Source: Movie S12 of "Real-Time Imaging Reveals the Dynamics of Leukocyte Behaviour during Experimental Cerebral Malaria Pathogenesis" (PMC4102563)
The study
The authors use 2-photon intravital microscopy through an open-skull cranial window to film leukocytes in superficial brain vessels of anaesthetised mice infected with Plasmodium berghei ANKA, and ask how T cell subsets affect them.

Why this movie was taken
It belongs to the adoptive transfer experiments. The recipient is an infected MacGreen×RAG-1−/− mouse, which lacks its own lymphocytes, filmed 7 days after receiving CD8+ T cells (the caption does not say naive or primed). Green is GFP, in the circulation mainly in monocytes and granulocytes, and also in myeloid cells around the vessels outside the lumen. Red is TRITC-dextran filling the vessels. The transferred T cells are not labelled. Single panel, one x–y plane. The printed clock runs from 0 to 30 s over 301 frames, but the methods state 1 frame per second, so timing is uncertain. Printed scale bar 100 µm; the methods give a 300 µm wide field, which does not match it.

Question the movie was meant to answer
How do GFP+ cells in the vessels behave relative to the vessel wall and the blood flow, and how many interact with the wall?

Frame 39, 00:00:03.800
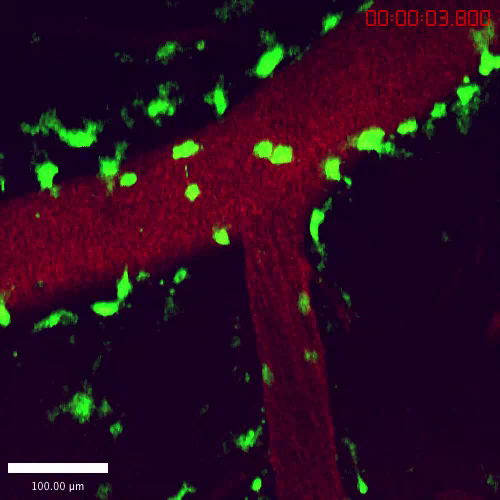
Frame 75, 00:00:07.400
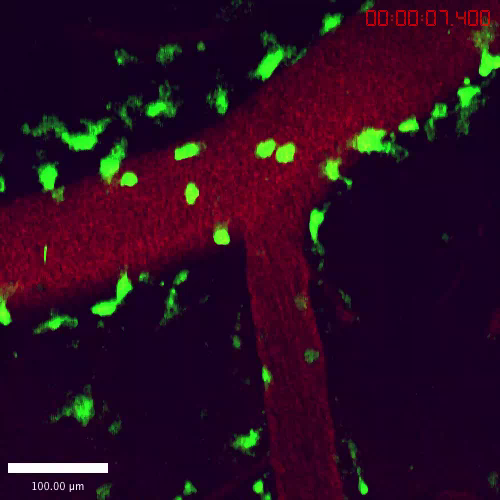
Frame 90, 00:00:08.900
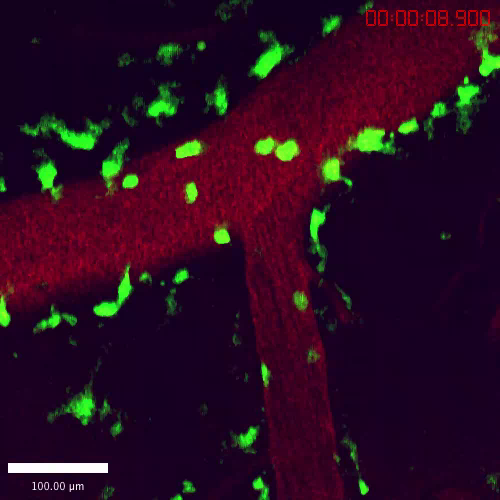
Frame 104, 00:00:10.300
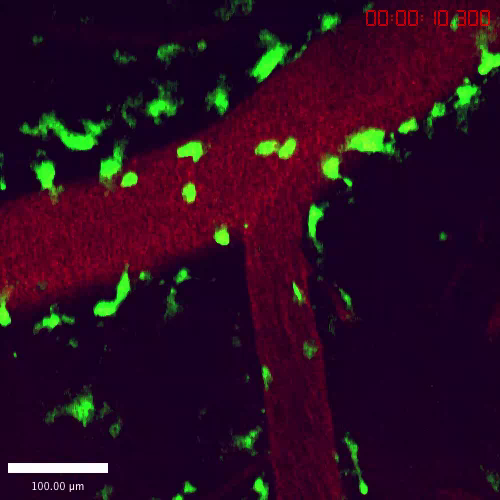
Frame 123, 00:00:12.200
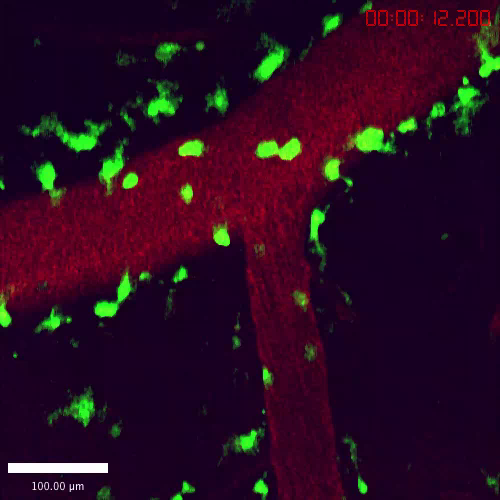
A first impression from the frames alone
Sliver shape could act as an internal clock and separate freely flowing from rolling leukocytes. Some passing cells appear once as slivers a few µm wide and about 20 µm tall by the printed bar. Others keep near-normal outlines and advance about 60 µm per frame. Sliver orientation and the upright texture of the dextran suggest a vertical fast-scan axis and a slow scan running across the field. If the slow scan runs against the flow, a several-fold narrowing implies several field widths per frame, roughly 1.5-2.5 mm per frame. That is plausible for venous blood at 1 frame per second but about ten times too fast on the printed clock. This would favour 1 frame per second independently of crawling speeds, and would put the compact cells at rolling speeds, far below the stream. It assumes the scan fills most of the frame interval and that slivers are whole cells.

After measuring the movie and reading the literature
Scan-squashed cells and tissue pulsing reveal movie timing
In this movie some fast blood cells appear as thin slivers, most likely because the microscope's beam scans against the flow, and a separate rhythm of tissue motion fits the one frame per second stated in the paper and not the roughly ten times faster printed clock.

The tests that would settle this, raw scan metadata and a line scan of the same vessel, are not available, and one prediction of the explanation failed elsewhere. Sliver tilt was opposite to the model in the saline movie's trunk (26 of 26 tilted slivers) and null in the uninfected movie (43 to 53).

The observation itself stands. Of 200 passing events in the trunk, 61 were slivers; tall upright ones numbered 46 in the lumen and none outside. Compact cells have a downstream partner in the next frame in 41 of 63 cases, slivers in 10 of 57, chance being about 0.07. That is a difference in persistence with a continuum of widths between, not a clean split: sliver persistence is slightly above chance, so some may be slow or be fragments.

The scan geometry can be measured from the tissue. Static cells sharing columns jitter together and those sharing rows do not, so the fast axis is vertical here. The slow scan fits right to left in 12 of 12 bootstraps, by a small margin. Blood runs left to right. Fast cells should then be narrowed, with tilt opposite to the vessel axis, and 37 of 51 tilted slivers agree (p=0.002), though two of the four named slivers detected do not. In the uninfected movie both fast axis and slivers are horizontal, but vessel direction changes too. Compression as the cause is inferred.

Slivers do not give a reliable clock: their width is near the pixel limit and a forward model shows neither width nor tilt calibrates speed. Tissue motion does better. It repeats every 0.35 frame in this movie and in the severe one, about 170 per minute at 1 frame per second and 1700 at ten. Only the first is possible for a mouse (established knowledge; no breathing record). The uninfected movie (90 or 903) and the saline movie (an unconstrained fit gives 78 or 780) are less decisive. The rhythm was tested by split halves and bootstraps, not by a shuffled null.

The paper already supplies the answers. It states that all videos run at 1 frame per second, gives 0.6 um per pixel and separates 'streaks' from slower rolling cells. Fig. 5B shows this very field with the same bar labelled 60 um. The narrowing law is published for red cells with a warning against reading speed from size.

Verdict: observation confirmed; counter-scan narrowing likely in this movie only; 1 fps supported; sliver clock weak; a timing and scale check, not new biology.

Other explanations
(1) Printed clock correct, 10 fps. For: S1 and S11 taken alone do not firmly exclude it. Against: about 1700/min in S12 and S13; free flow would be about 10-20 mm/s; the paper states 1 frame/s; all four movies step 0.1 s with the same bar. 4%.
(2) Motion is instrument vibration or electrical pickup. Against: period differs between movies (about 195, 205, 210, 360 columns) while the fitted frame interval stays near 534-566. Untested: any instrument record. 5%. The scan axis would still stand.
(3) Slivers are fragments, debris or grazing sections. For: height median is only 11-12 px, and some outside-lumen slivers occur in S11 and S13. Against: tall ones match a cell diameter. 25-30% that this is a major share.
(4) Cells truly elongated or aligned. Against: they lie across the flow, and lie flat in S1 where the scan axis is horizontal. But in S1 the vessel also runs differently, so scan axis and vessel direction change together. 5%.
(5) Co-flow scan. Against in S12: scan direction and tilt majority. The S11 trunk, co-scan by the published arrow, contradicts the simple model and is unexplained.

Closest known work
Nearest, opened in part: PMC6610068. Eq. 2 gives apparent size as real size x Vscan/(Vscan-Vcell), with narrowing when scanning against flow: same physics, for red-cell line scans, and it warns that speed cannot be estimated directly from apparent size. Left as new: only its application to GFP+ leukocytes in one archived frame movie, and the tissue-motion check of the clock. Source, PMC4102563 (opened): streak against rolling and 1 fps already stated. PMC3543396 (opened in part): cardiac and respiratory artefacts in two-photon movies; frames removed, rhythm not used as a clock in the passages read. PMC3074458 (opened in part): mouse pial window, RBC tracking up to 8 mm/s, rolling defined as significantly slower than blood. Abstract only: PMC6201912 (strip-based motion within raster retinal frames), PMC3383695, PMC1955438 (line-scan velocimetry).

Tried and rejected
Dextran texture as evidence of scan axis: uninformative in the trunk. Row against column banding in dark tissue: no clear difference in red or green; blue was stronger by column, not interpreted. Tilt as a general test: opposite in the S11 trunk (26 to 0), null in S1 (43 to 53, p=0.36), weak in the S12 stem (11 to 4, p=0.12). Forward model: slope is non-monotonic in speed and chord width falls to 1-3 px, so neither is a calibrated speedometer. S11: the unconstrained period was 417 columns, twice the constrained 204-212, and its direction margin was 0.72 against 0.71 in the first fit, later 12/12 bootstraps. S13 direction: 10/12, R2 0.465 against 0.458. The S12 motion curve has smaller extra peaks (near 280 columns) that were not explained. One script failed on syntax. Searches for single-image flow mapping returned no matching paper.

